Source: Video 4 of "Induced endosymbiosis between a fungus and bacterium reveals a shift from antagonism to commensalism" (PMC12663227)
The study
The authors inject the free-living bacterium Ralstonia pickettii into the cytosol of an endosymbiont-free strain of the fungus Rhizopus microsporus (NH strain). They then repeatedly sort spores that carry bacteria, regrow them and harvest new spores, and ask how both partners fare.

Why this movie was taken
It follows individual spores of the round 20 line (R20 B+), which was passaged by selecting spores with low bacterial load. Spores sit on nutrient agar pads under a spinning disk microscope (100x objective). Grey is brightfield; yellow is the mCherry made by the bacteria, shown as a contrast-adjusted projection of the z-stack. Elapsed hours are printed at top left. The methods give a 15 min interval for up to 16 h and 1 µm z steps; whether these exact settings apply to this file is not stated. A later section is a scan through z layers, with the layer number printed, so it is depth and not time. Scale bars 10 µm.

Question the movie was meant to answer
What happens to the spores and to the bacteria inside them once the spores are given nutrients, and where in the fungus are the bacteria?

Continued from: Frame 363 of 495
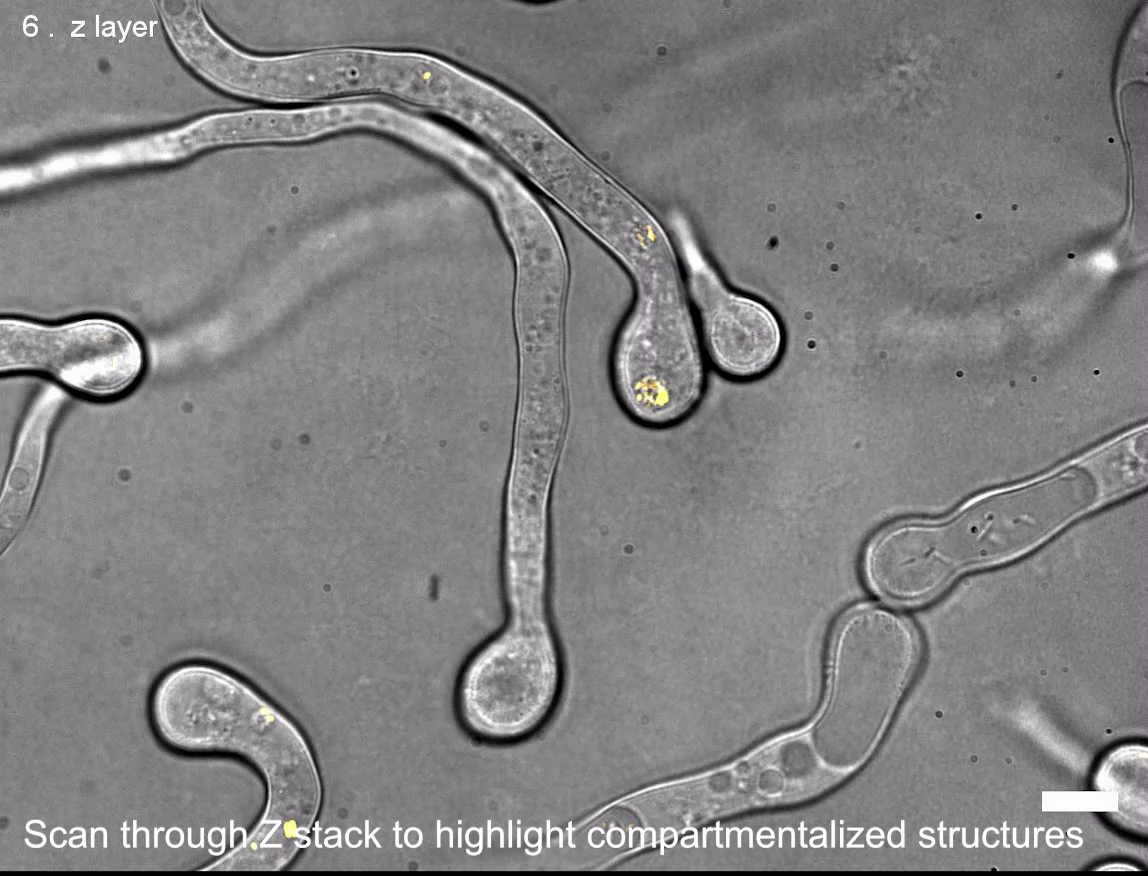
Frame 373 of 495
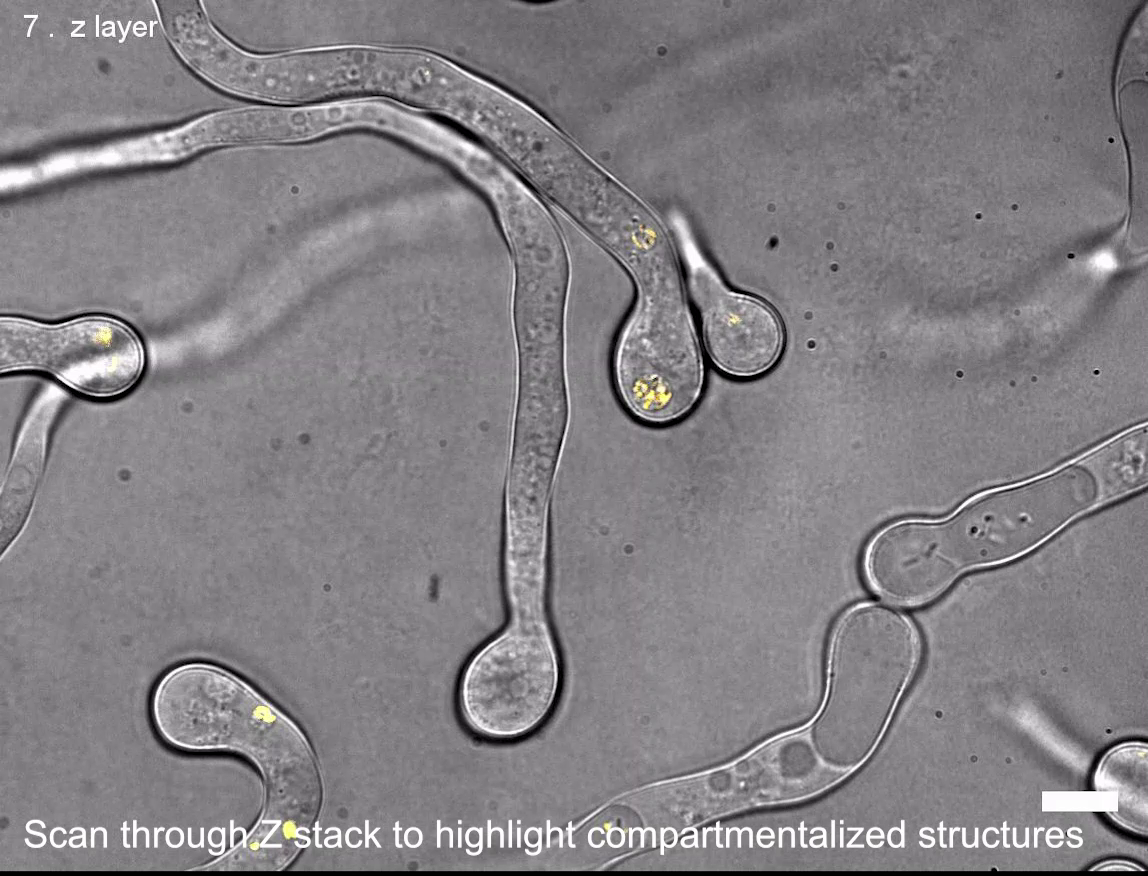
The central germling probably holds its bacteria inside rounded compartments, and this seventh layer fits that well; again, only depth has changed. The group just beyond the neck, loose in the last layer, now forms a ring about 3 µm across, with mCherry around its edge and little in the middle. The spore-end clump resolves into short bodies packed within a rounded area. Bacteria lining or clinging to a vacuole would look like this, but without a membrane marker we cannot tell inside from outside.

Other bacteria lie at this depth too: the smaller partner shows a spot again, probably a different cell from its layer-five rod, the bent germling's tube-base group is larger, and the leftmost germling gains a dim patch.

The lower right-hand germling is not wholly mCherry-free. Farther along its hypha, a compact mCherry body and an unlabelled dark body lie within a second clear space with a sharp curved edge. Bacteria that entered the hypha may thus also have ended up in a large vacuole, labelled and unlabelled ones together. The upper germling's rods remain unlabelled.

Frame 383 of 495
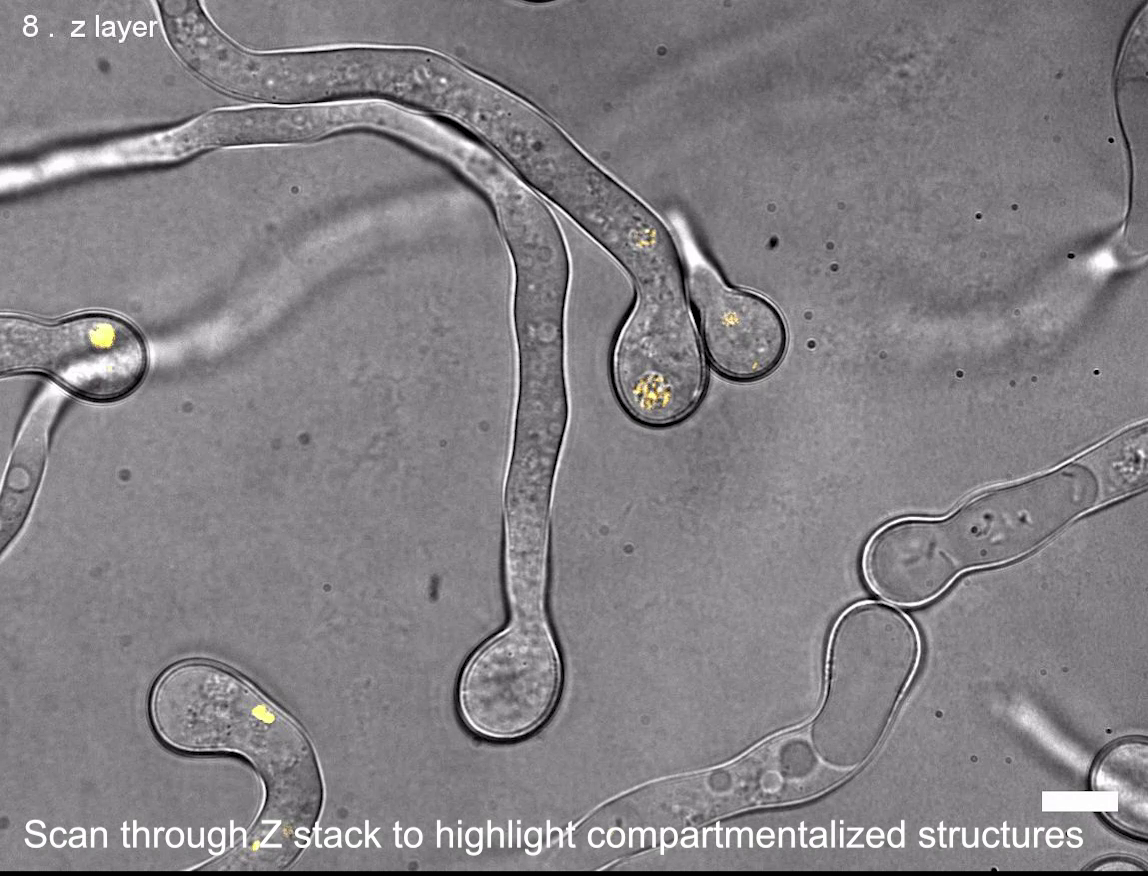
The fungus probably holds its bacteria in packets that are rounded in three dimensions; in this eighth layer only depth has changed. The central germling's spore-end clump is still about 5 µm across, with short mCherry bodies separated by dark gaps, and has now spanned five layers. If steps are 1 µm, it is about as deep as it is wide. That shape alone would also suit a membrane-free colony, but the round outline that shrank around these bacteria earlier favours a vacuole. The neck ring is breaking into dimmer pieces as focus leaves its widest part.

The smaller partner's spot opens into a cluster about 2 µm wide, so the last layer probably caught its edge rather than a single cell; a separate rod lies near the wall. The leftmost germling contains a dense mCherry mass about 3 µm across, so packing recurs across hosts, with varying density.

The lower right-hand germling's hyphal spot has all but gone from this layer, consistent with a small, shallow source. The upper one's rods remain unlabelled, and both clear compartments keep their boundaries.

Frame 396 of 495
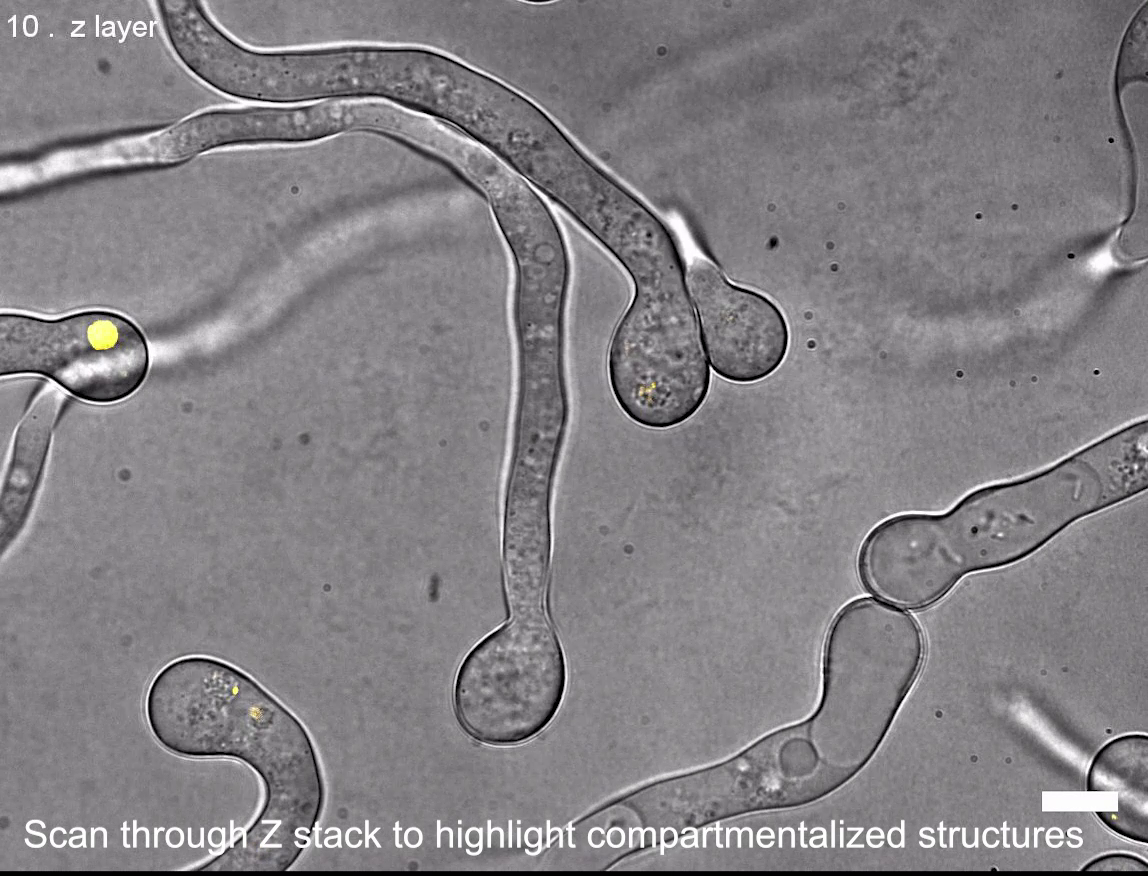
The bacterial packets end at different depths, so the fungus holds them as separate, bounded bodies rather than one spread population. Only focus has moved, by two layers. In the central germling, the neck packet loses its mCherry in layer nine, yet its rounded patch of rod-like granules stays visible; by layer ten the spore-end packet keeps only a few mCherry points among similar granules. This supports those granules being bacteria. It also shows that rods can be visible without mCherry near a packet's edge in depth. The upper right-hand germling's rods, however, have lacked mCherry in every layer so far, which still favours death or lost expression.

The leftmost germling's mass broadens into a smooth disc about 4 µm across. Bacteria crammed into a round vacuole would look like this, though saturated signal hides individual cells. In the bent germling, the dense mass gives way to small spots beside granular patches. The long comparison germling remains negative, and the right-hand compartment boundaries persist.

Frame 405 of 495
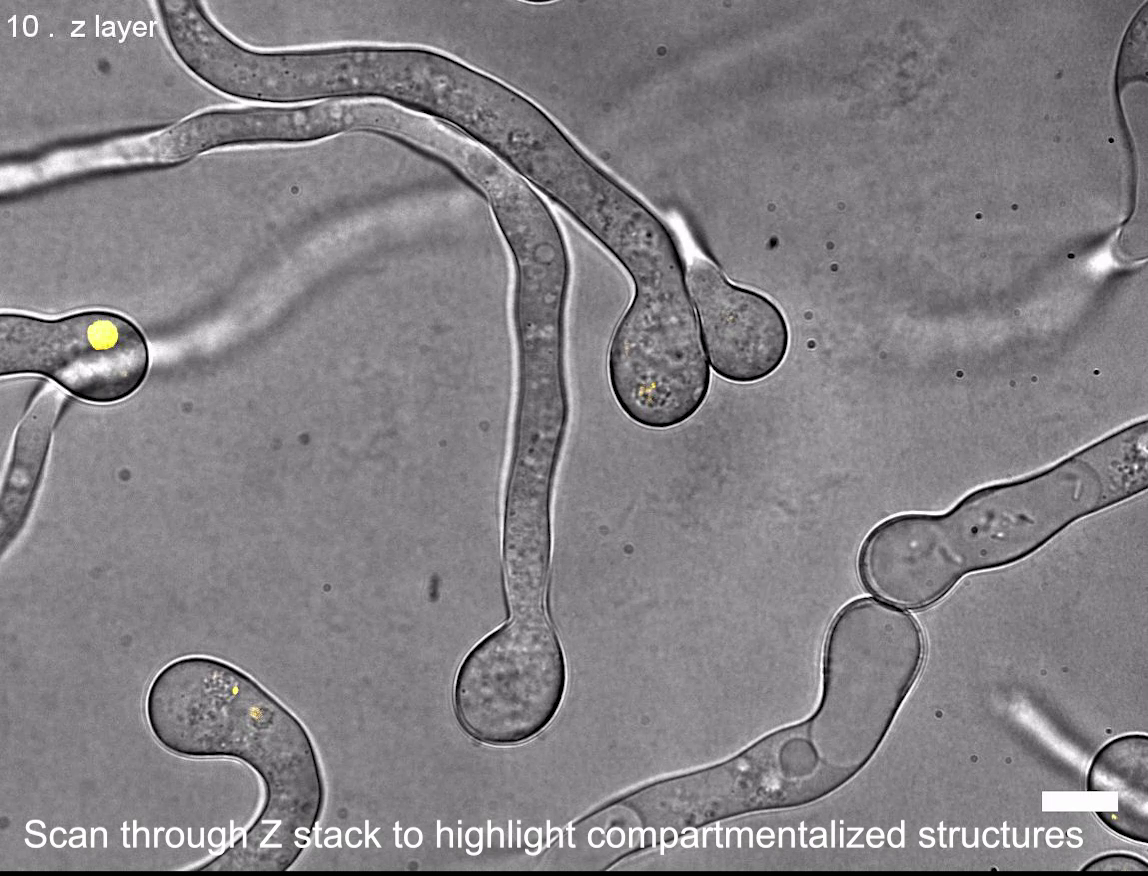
Neither partner changes here: the movie holds on layer ten, so neither time nor depth advances, and the slight flicker of the faint mCherry specks carries no biological meaning. The stillness therefore says nothing about whether the bacteria are immobile.

The held layer does allow one comparison of size. In the lower right-hand germling, a smooth round body about 5 µm across, probably a vacuole, sits against the curved front of the clear compartment and contains no detectable mCherry. The leftmost germling's bacterial disc is about 4 µm across and similarly round. The fungus thus forms round compartments large enough to hold such a packet. A vacuolar home is plausible, since outlined round bodies enclosed bacteria in two neighbouring germlings at 11 to 13 h. For the leftmost disc itself it remains a guess, because no membrane is resolved around it and a dense, saturated cluster could also look round.

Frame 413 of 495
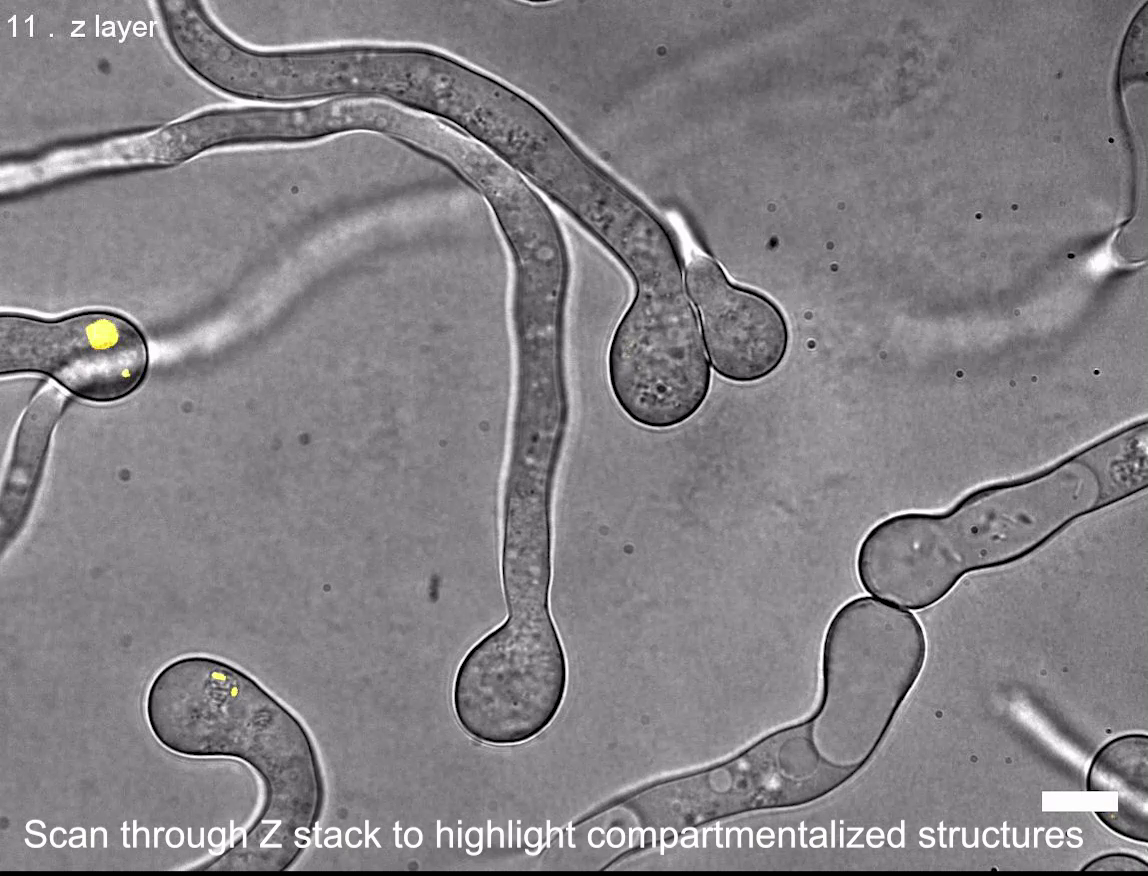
The central germling's spore-end packet has run out of bacteria bright enough to detect, so this layer probably passes just beyond its labelled part; only depth has changed. Dark granules remain where mCherry was, as happened at the neck packet's edge. The signal spanned layers four to ten, about 6 to 7 µm if steps are 1 µm, although optical blur lengthens that, so a roughly round packet still fits.

Other hosts hold bacteria at this depth. In the bent germling, two short mCherry bodies, the longer nearly 2 µm and so plausibly single cells, sit at the margin of a rounded granular patch, while the neighbouring patch loses its signal. Bacteria lining a compartment would look like this, but so would a loose cluster. The leftmost germling's mass stays about 4 µm wide but gains an uneven outline, better matching packed cells than a smooth body, and a separate spot appears near its wall.

The upper right-hand germling's rods still lack mCherry.

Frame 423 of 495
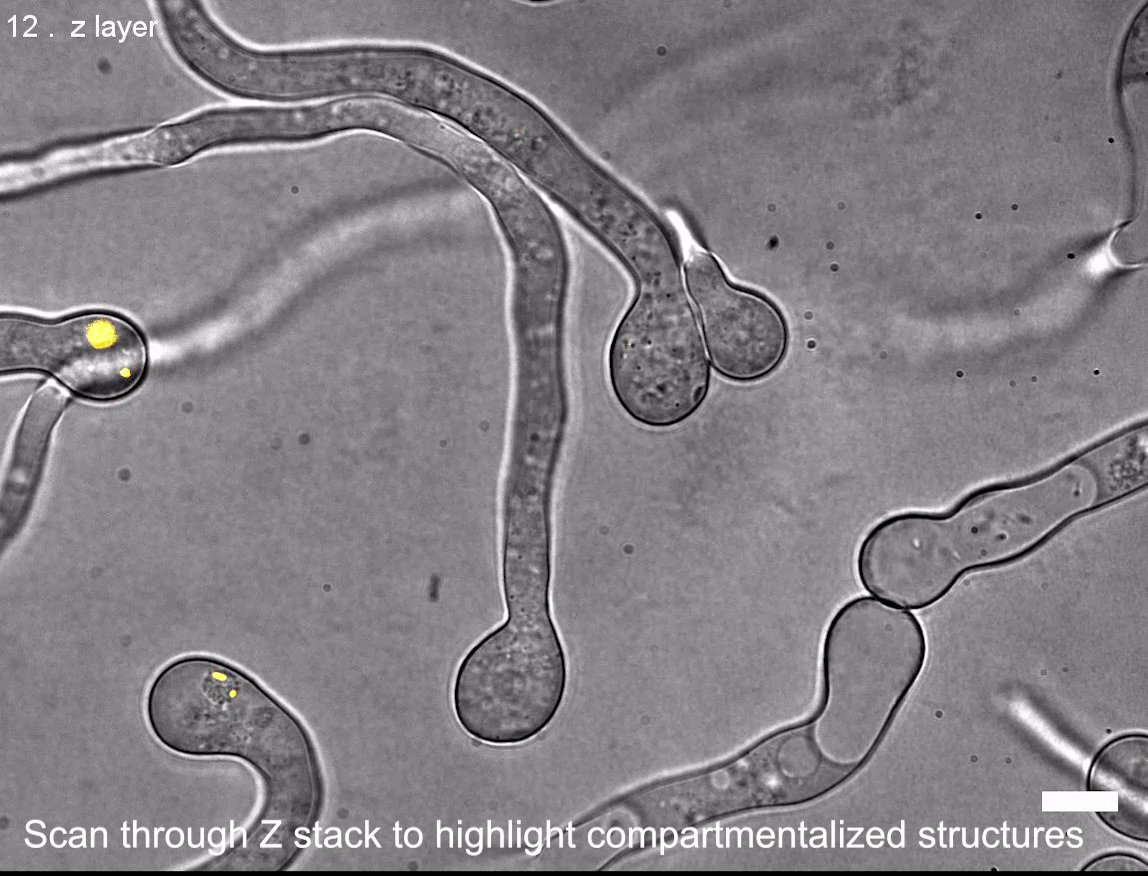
The bent germling gives this layer's clearest sign of compartments: its granular patch sharpens into a rounded area about 4 to 5 µm across, and the two mCherry bodies keep their places at its margin, slightly brighter. Only depth has changed. Bacteria held in or against a vacuole would look like this. The granules between them lack mCherry, so they could be dim or dead bacteria or simply fungal contents, and no membrane is resolved.

The central germling is not quite free of signal beyond its spore-end packet. Very faint specks appear along the side of the spore body and in a granular patch of hypha roughly 25 µm beyond the neck. They could be scattered dim bacteria, out-of-focus light or autofluorescent granules.

The leftmost mass stays about 4 µm wide, and its neighbouring spot grows, so that spot is a separate body centred deeper in the scan. The upper right-hand germling's bodies still lack mCherry, and both clear compartments keep their curved fronts.

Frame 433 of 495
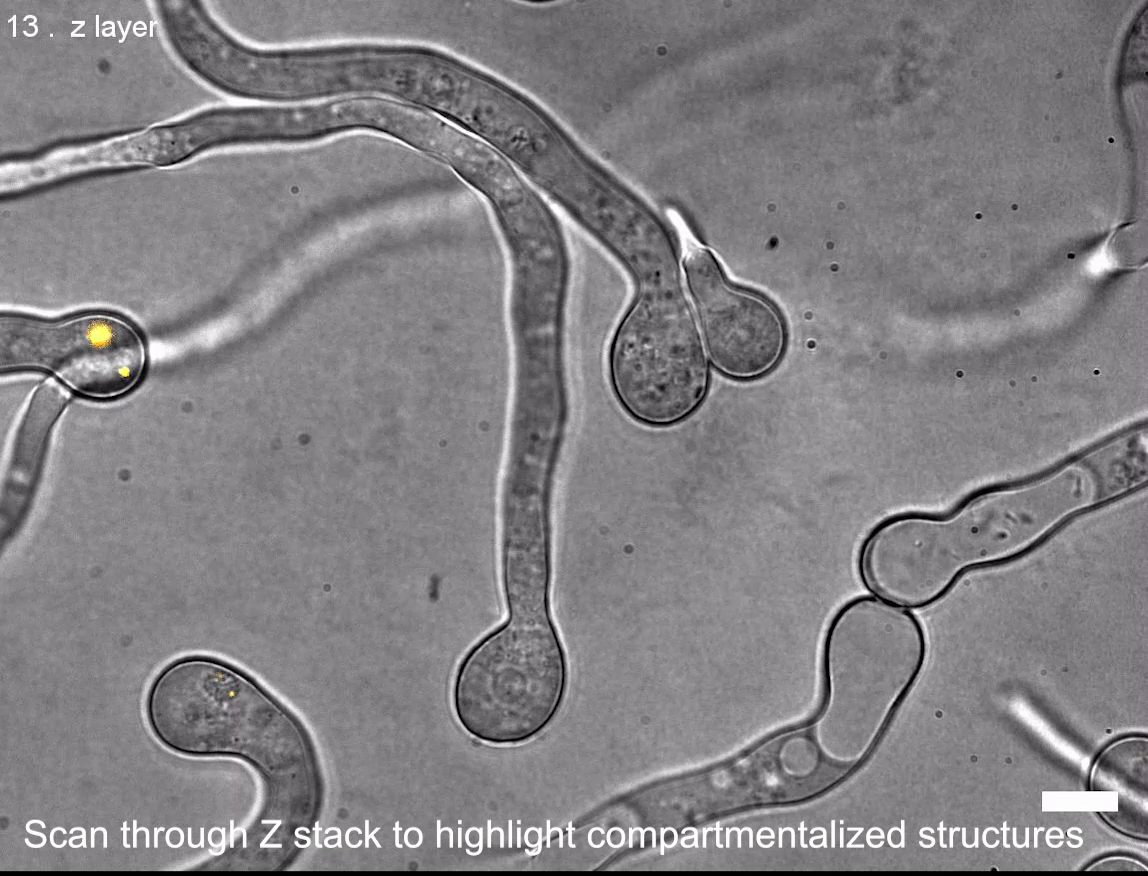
The leftmost germling holds its bacteria in a packet rounded in depth as well as across, and this layer reaches its tapering side; only depth has changed. The mCherry disc was about 3 µm wide in layer eight and 4 µm through the middle layers, and is now a bright core of roughly 3 µm with a dimmer, ragged rim. A packed vacuole or a tight, membrane-free colony would both taper this way, and blur makes the packet seem deeper. Its neighbouring spot stays bright, so that separate group extends to this depth.

In the bent germling, the two mCherry bodies shrink to faint specks together while the granular patch stays visible, so they lay at similar depths and were thin, as single cells or small groups would be.

The mCherry-free comparison germling now shows a faint ring in its spore body. Whether compartment or focus effect on the curved spore, it warns that round outlines alone do not prove bacteria. The right-hand compartments keep their curved fronts, and the upper one's bodies still lack mCherry.

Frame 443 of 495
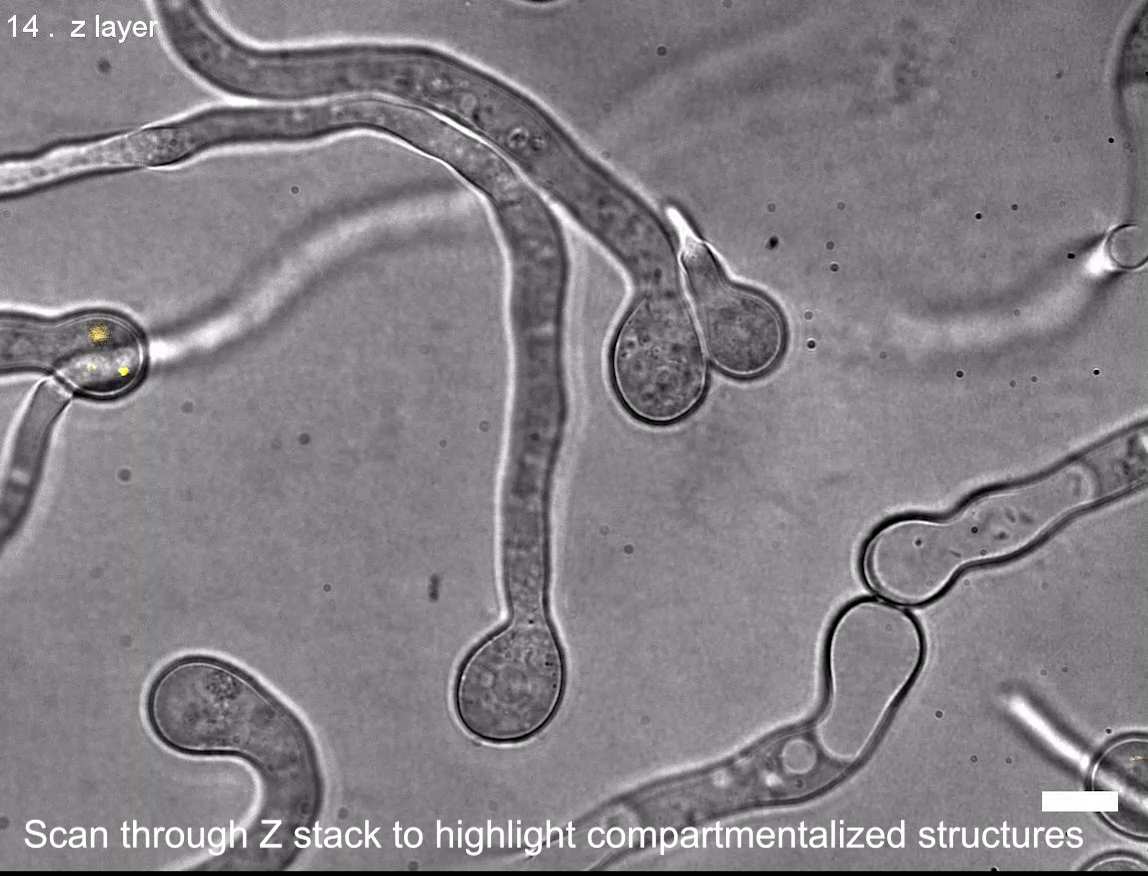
The leftmost spore overlies, or lies under, at least two bacterial populations at different depths: its main packet shrinks to a dim, speckled patch about 2 µm wide, while the neighbouring group stays bright and new faint specks appear beside it. Only depth has changed, so the packet is being left by focus, not dissolving. These deeper bacteria lie in the pale half of the spore body, in line with the blurred hypha outside. That hypha came from beyond the field and crossed this spore at about 7.75 h, and its stretch outside the spore showed mCherry at times between 10.5 and 13 h. The deeper group may therefore belong to the crossing hypha rather than to the spore.

The bent germling loses its last mCherry although its granular patch remains distinct, so those granules could still be dim bacteria or fungal contents. The spore at the lower right edge gains a faint mCherry streak.

In the comparison germling, the ring gives way to several small round bodies without mCherry, probably vacuoles, so the fungus forms round compartments without detectable bacteria. The right-hand clear compartments persist.

